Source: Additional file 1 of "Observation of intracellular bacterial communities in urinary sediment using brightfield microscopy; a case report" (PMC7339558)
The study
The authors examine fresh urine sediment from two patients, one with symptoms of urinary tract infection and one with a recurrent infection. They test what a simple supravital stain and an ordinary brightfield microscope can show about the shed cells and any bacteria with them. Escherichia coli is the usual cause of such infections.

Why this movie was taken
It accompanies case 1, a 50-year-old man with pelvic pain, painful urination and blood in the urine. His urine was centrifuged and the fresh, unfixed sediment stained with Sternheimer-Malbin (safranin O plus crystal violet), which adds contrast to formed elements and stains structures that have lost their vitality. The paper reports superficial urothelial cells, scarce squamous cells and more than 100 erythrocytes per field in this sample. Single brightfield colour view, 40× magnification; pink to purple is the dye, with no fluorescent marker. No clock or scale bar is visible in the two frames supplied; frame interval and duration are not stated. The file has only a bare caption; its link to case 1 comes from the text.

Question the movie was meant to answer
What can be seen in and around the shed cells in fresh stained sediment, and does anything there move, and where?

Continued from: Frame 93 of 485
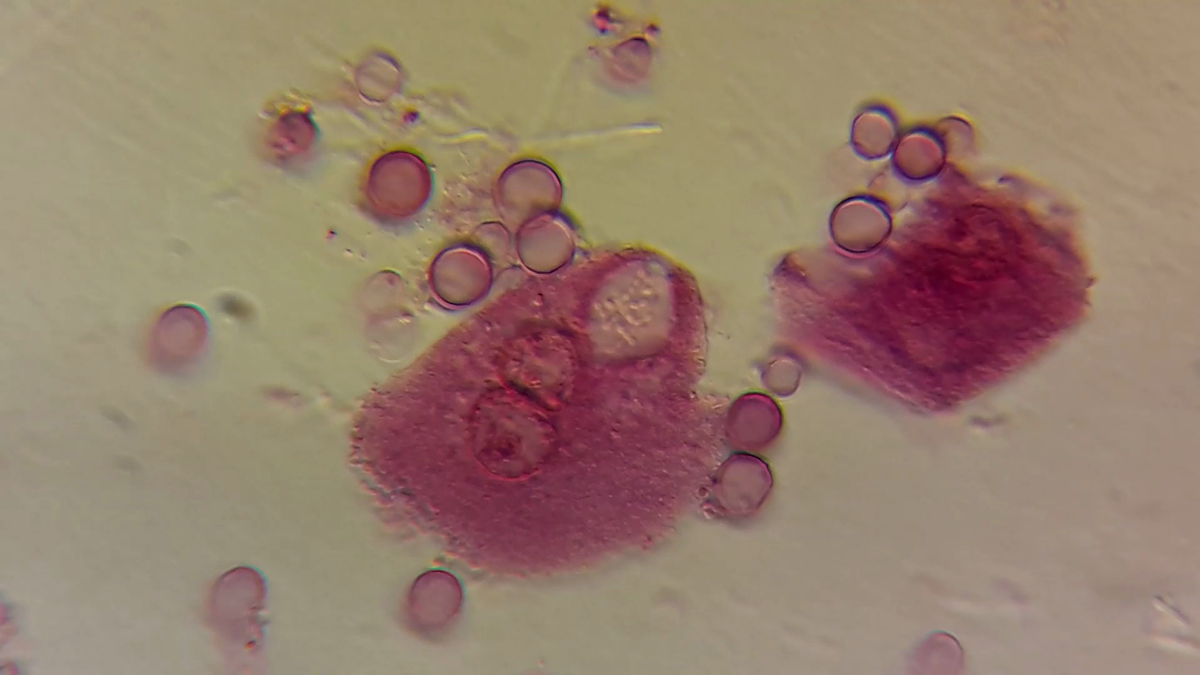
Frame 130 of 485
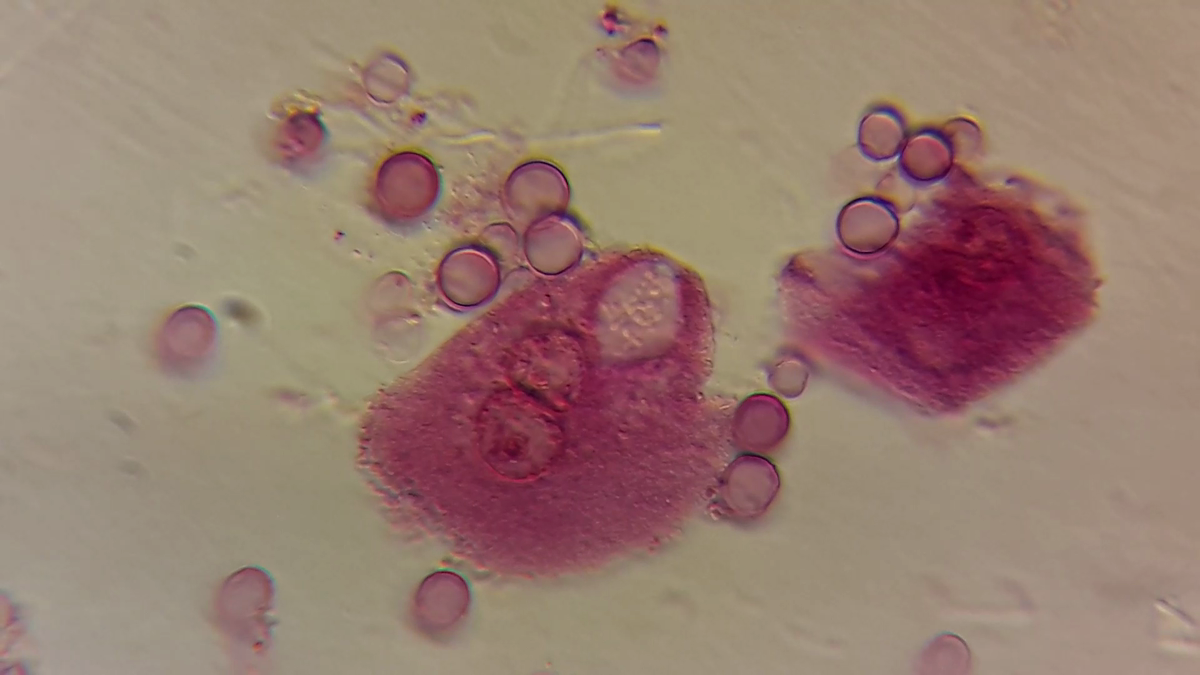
The curved line of grains in the middle of the umbrella cell's pale compartment has bent round into a partly ring-like hook. The rod at the inner end wobbles between roughly 40 and 60 degrees around an almost fixed centre, and the outer row of grains, the rim and the chromatin of both nuclei keep their pattern. A rod whose centre stays within about a quarter of a micrometre while its angle swings is probably crowded or attached at one point; it is not swimming freely.

The compartment looks slightly pinker, but so do the stained cytoplasm, the angular cell and the pale erythrocytes at the same moment, so this is probably a change in the camera's colour rendering and not dye leaking in.

The erythrocytes keep their smooth, round outlines, and none newly fades to a ghost, so no haemolysis is visible over this interval. Rounded, regular erythrocytes generally favour bleeding from the lower urinary tract over the glomerulus, consistent with his symptoms. All the cells shift back and forth together, so neither epithelial cell is moving.

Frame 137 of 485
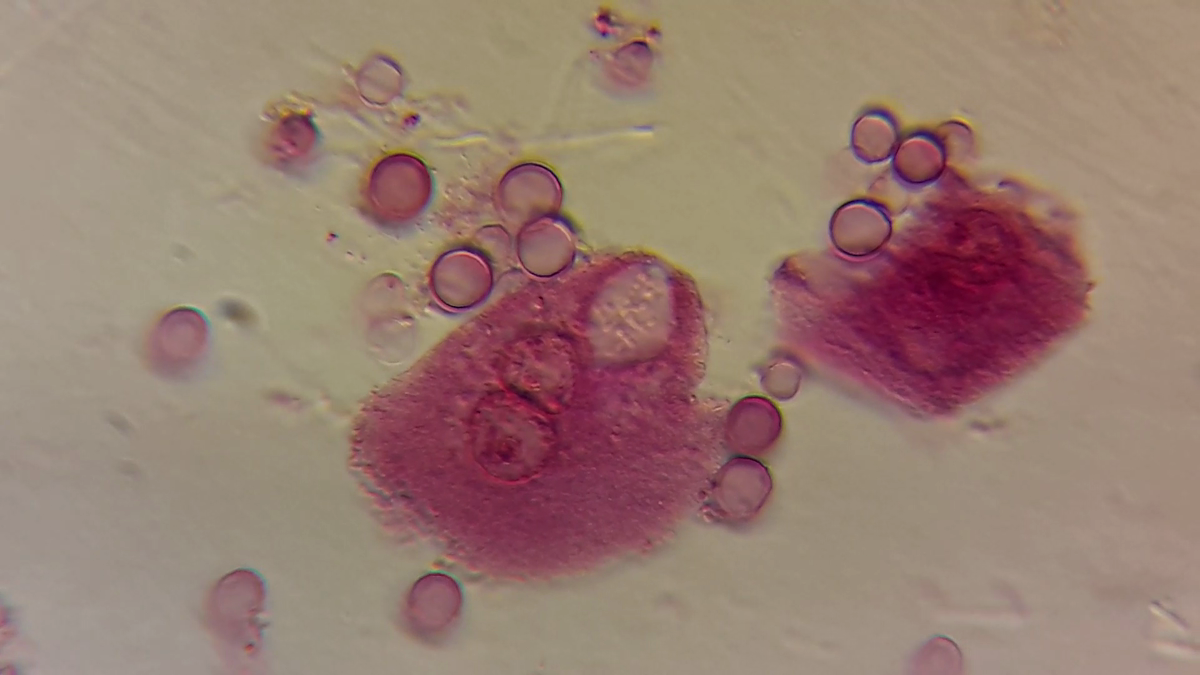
The grains in the middle of the umbrella cell's pale compartment have rearranged again, within only seven frame steps. The ring-like hook has opened into a straighter line slanting from the middle toward the far side, with one grain lying free beyond it. The rod at the inner end, the outer row of grains, the rim and the chromatin of both nuclei keep their pattern, so the change belongs to these few grains.

The erythrocytes give a rough ruler: if they are about 7 µm wide, most grains are about 1 to 2 µm long and the inner rod about 3 µm, sizes that fit *E. coli* but also degenerative granules. If the movie runs near 30 frames per second, which is not stated, a 1 µm particle in watery fluid would diffuse roughly half a micrometre in this interval. Brownian motion could therefore alter such a pattern without swimming.

The angular cell, its erythrocytes and the other settled cells shift together, back and forth, so no cell moves independently.

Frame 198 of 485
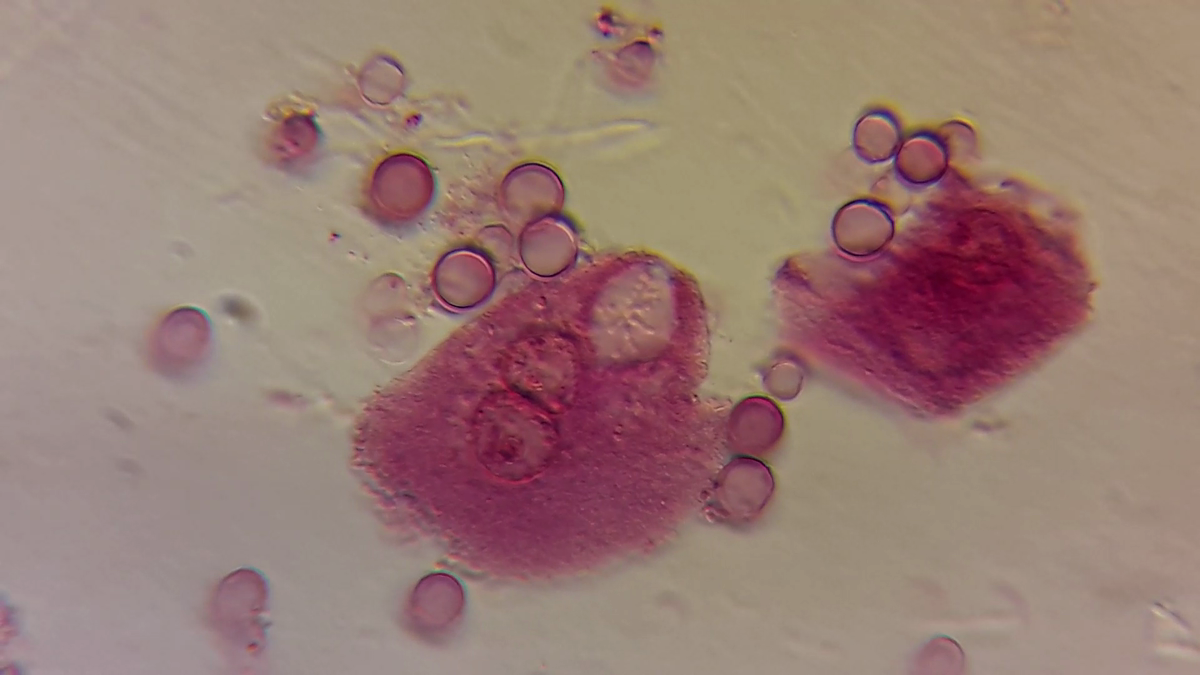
The rod at the inner end of the umbrella cell's pale compartment has lost its earlier form: after keeping its place to about frame 148 it broadens, and a shorter, steeper, forked grain stands there now. It may have tipped out of focus or been joined by another grain. In the middle, the slanting line has become a longer, beaded one radiating from a central knot, giving a star-like cluster. The outer row, the rim and both nuclei keep their pattern. The compartment is only about 10 µm across, so a typical *E. coli* swimming at about 20 µm/s could cross it in half a second. The inner rod instead stayed within a fraction of a micrometre for about a hundred frames, which argues against free swimming for that rod at ordinary video speed, though not against a living, crowded bacterium.

The pale, probably mucous strand beyond the nuclei has bent further from the umbrella cell and frayed into two, and another pale strand at the field's edge is sliding past a faint erythrocyte. Fluid or mucus is therefore moving slowly around cells that stay put. Neither epithelial cell swells or lyses.

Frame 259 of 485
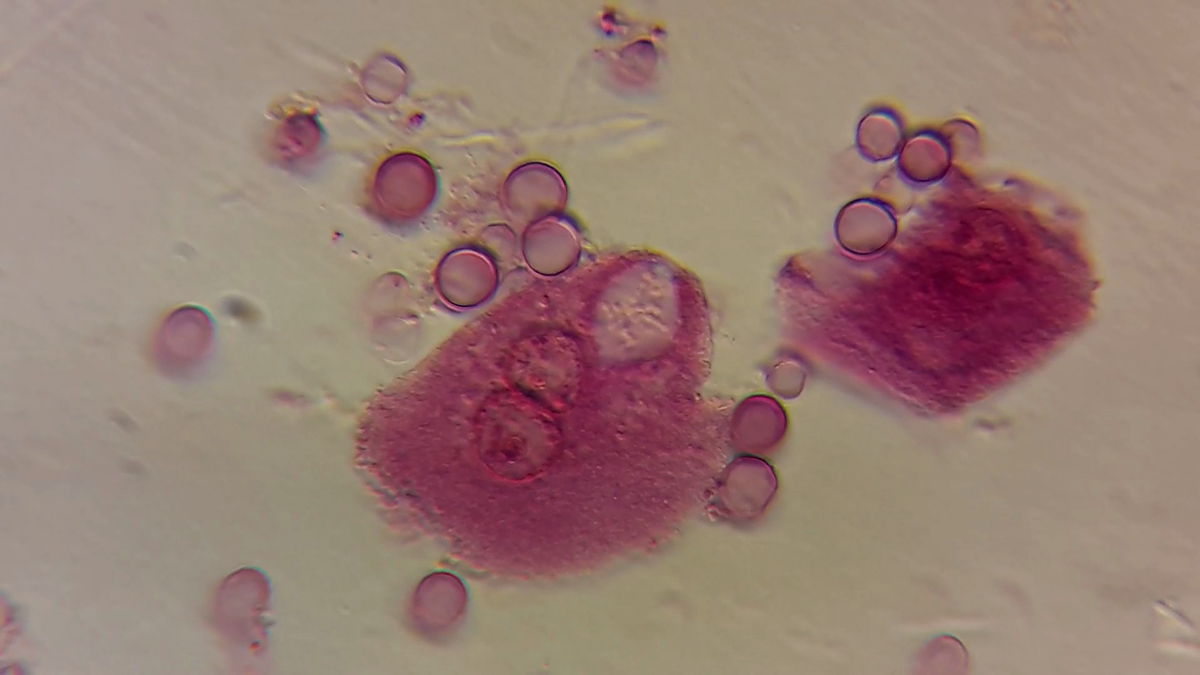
The beaded line in the middle of the umbrella cell's pale compartment has loosened into separate paired grains and then formed again as a longer line, about 6 µm, slanting from the middle to near the far wall. It is longer than a usual *E. coli*, so if it is bacterial it is probably two or more rods end to end, or a filament. The grain at the inner end has also changed shape and tilt. The outer row, the rim and the chromatin of both nuclei keep their pattern. Rearrangement therefore persists past the midpoint of the movie with no clear sign of stopping, as expected for Brownian motion and also for bacteria that still have energy to move.

The strand beyond the nuclei keeps bending away from the umbrella cell, and the one at the field's edge has slid a further 3 µm or so. The angular cell keeps its creases, staining and attached erythrocytes, moving only with the whole view. Neither epithelial cell swells or lyses, and no erythrocyte newly fades to a ghost.

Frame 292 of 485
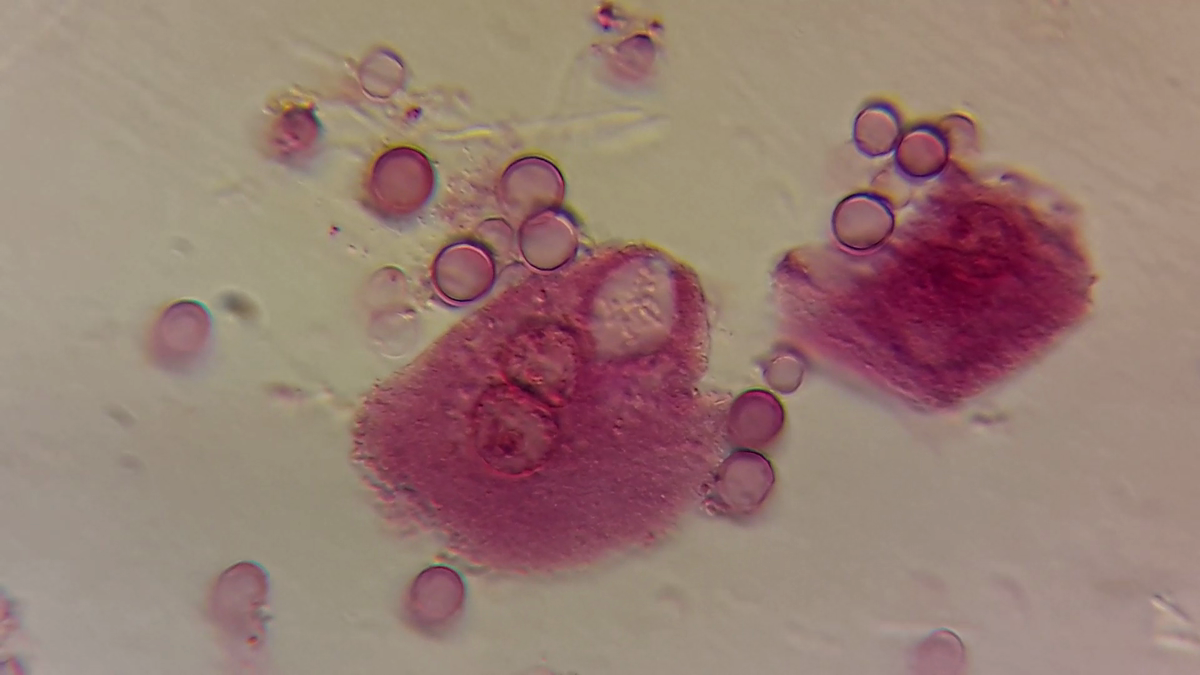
The long slanting line of grains in the umbrella cell's pale compartment mostly holds its place and tilt, running from the middle to near the far wall with a second, shorter line beside it. The small grain at the inner end has moved. The outer row of grains, the rim and the nuclei keep their pattern, and no grain visibly leaves. A long body would be slow to turn in a crowded space, so its steadiness does not tell a passive filament from a living one.

In experimental infections, *E. coli* can enter bladder cells in fusiform vesicles, which the living cell may push back out by exocytosis. At roughly 10 µm across, this compartment is far larger than one such vesicle. If it holds bacteria, it has probably enlarged by fusion or swelling; a degenerative vacuole remains equally possible.

The angular cell and its erythrocytes drift together, with no visible deformation or lysis. Only the pale strand at the field's edge moves on its own, sliding on past the faint erythrocyte there.

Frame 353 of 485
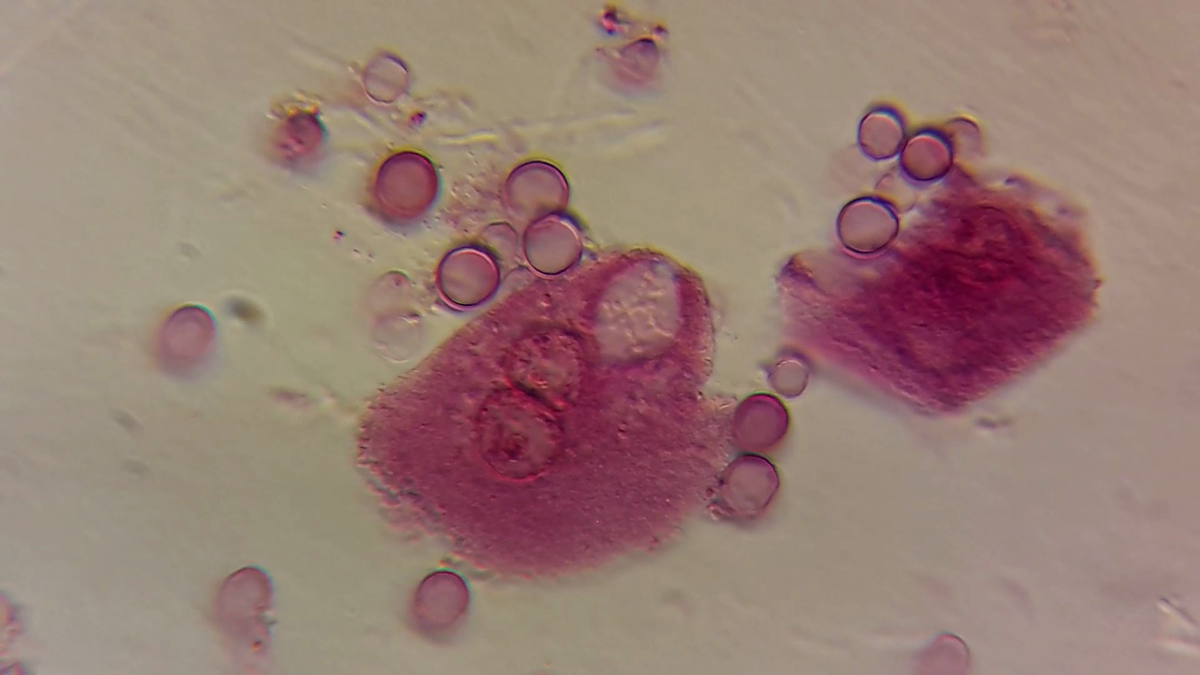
The long line of grains in the umbrella cell's pale compartment has bent and shifted outward. After holding its tilt for about 30 frames it arches, and now a thin, bent line reaches the compartment's far inner corner, while an arch of grains remains in the middle. Its tip meets the wall without visibly crossing it, so the boundary still stops it sideways. The outer row, the rim and the main chromatin clumps of both nuclei hold their pattern. Bending fits a flexible chain or filament, or rods joined loosely end to end; swimming and Brownian jostling remain unresolved.

The grains do not clearly become more numerous, but this is weak evidence against bacteria: *E. coli* needs about 20 minutes or more to divide, so a short clip would show no growth.

The angular cell and its erythrocytes drift together with the view, and the pale strand at the field's edge slides on. Neither epithelial cell visibly swells or lyses, and the erythrocytes keep their outlines.

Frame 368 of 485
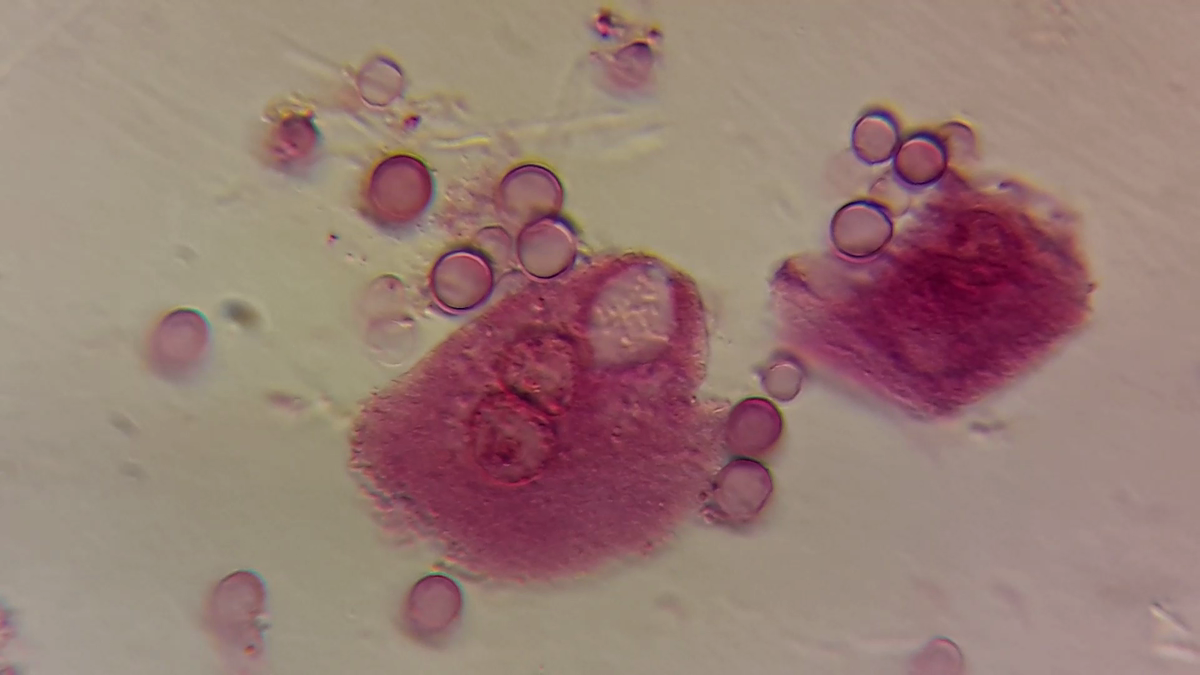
The thin line of grains reaching the far inner corner of the umbrella cell's pale compartment stays there but lies flatter, and the grain at the inner end has rounded into a bright spot, probably by turning end-on or changing focus. The arch in the middle has loosened. The outer row of grains, the rim and the main chromatin clumps of both nuclei keep their pattern over these fifteen frame steps. The stained cytoplasm beside the compartment shows no comparable change, although its dense dye could hide small movements. The grains that move are thus confined to the middle and inner end, where they could move by swimming or Brownian jostling.

The angular cell keeps its creases and attached erythrocytes and drifts with the other settled cells, so no cell outside the compartment shows independent movement or lysis.

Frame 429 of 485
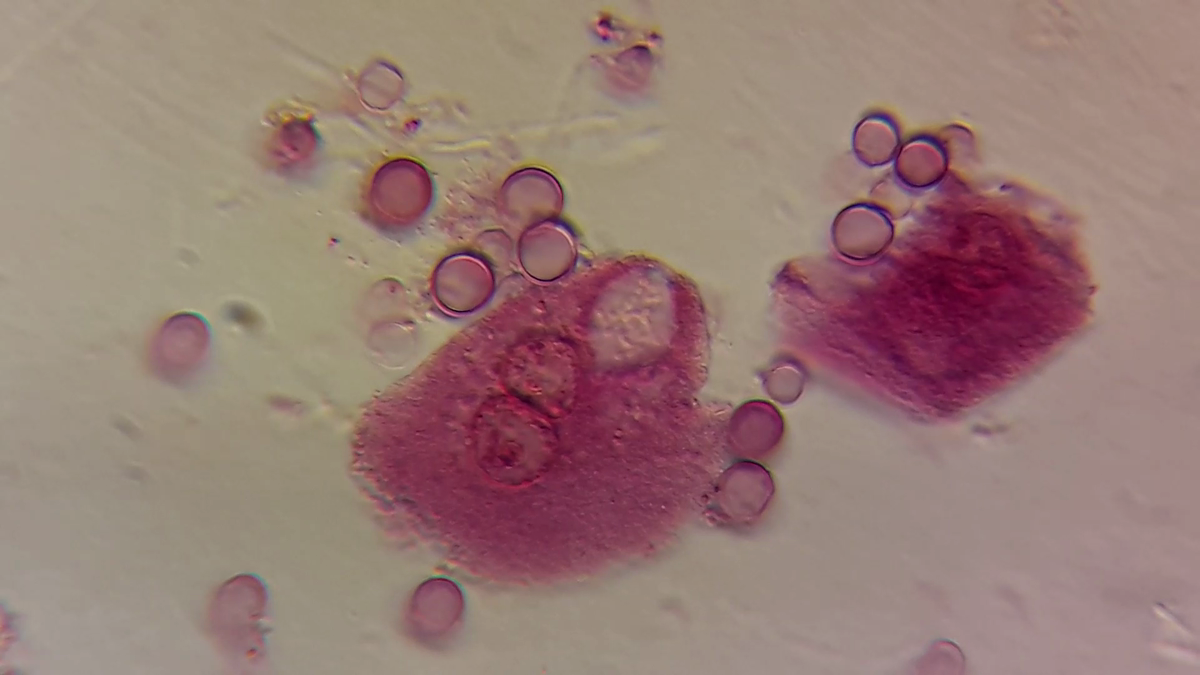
The line of grains at the far inner corner of the umbrella cell's pale compartment lasts for most of this interval, swinging a little, and then fades near its end; a curved arch now stands in the middle and far part. The outer row, the rim and the main chromatin clumps of both nuclei keep their pattern, so the same inner grains are still moving late in the movie. That would fit bacteria that retain energy to move, or Brownian jostling, and no grain makes a run that separates the two.

Seen from above, the rim shows sideways confinement only, so the space could be a sealed vacuole or a pit open to the urine. This matters because the pale strands outside show slow movement of fluid or mucus, which could also stir grains in an open pit. Focusing through its depth would help show whether the grains are truly intracellular.

The angular cell, its erythrocytes and the small projection-bearing erythrocyte keep their shapes and spacing, drifting slightly with all the settled cells. The strand at the field's edge has tilted and is fading from view. No cell outside the compartment moves independently or visibly lyses.

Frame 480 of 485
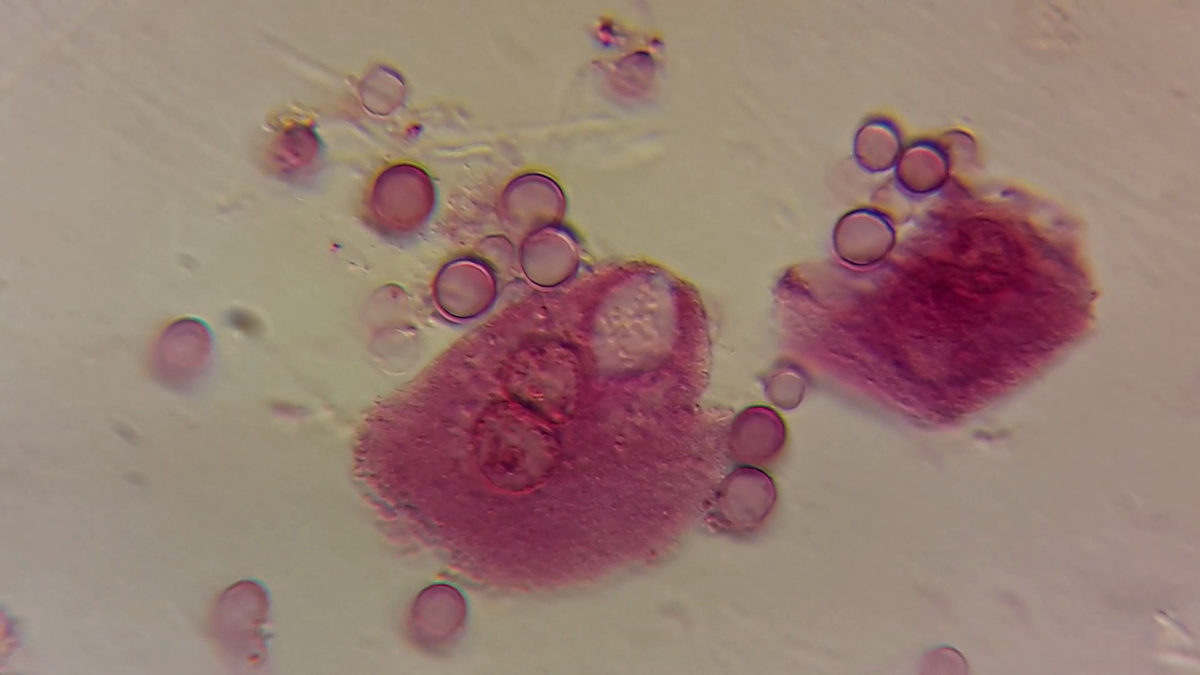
The inner grains of the umbrella cell's pale compartment have rearranged once more, so they still move almost at the movie's end. The line to the far inner corner has gone, apart from a brief faint streak, and a grain with a thin tail now lies along the inner border. A grain beside the nuclear wall, fixed until now, has probably begun to tilt. The row toward the outer end, the rim and the main chromatin clumps of both nuclei still keep their pattern.

If the grains are bacteria, living or dead, they lie in a cell that has probably died, and shedding it would carry them out in the urine. Degenerative granules in Brownian motion would look similar, and antibody staining for *E. coli* would separate the two without showing whether it is alive.

The angular cell, its erythrocytes and the other settled cells shift together, without deformation or lysis. The strand beyond the nuclei has bent a little further, and the one at the field's edge is no longer visible.

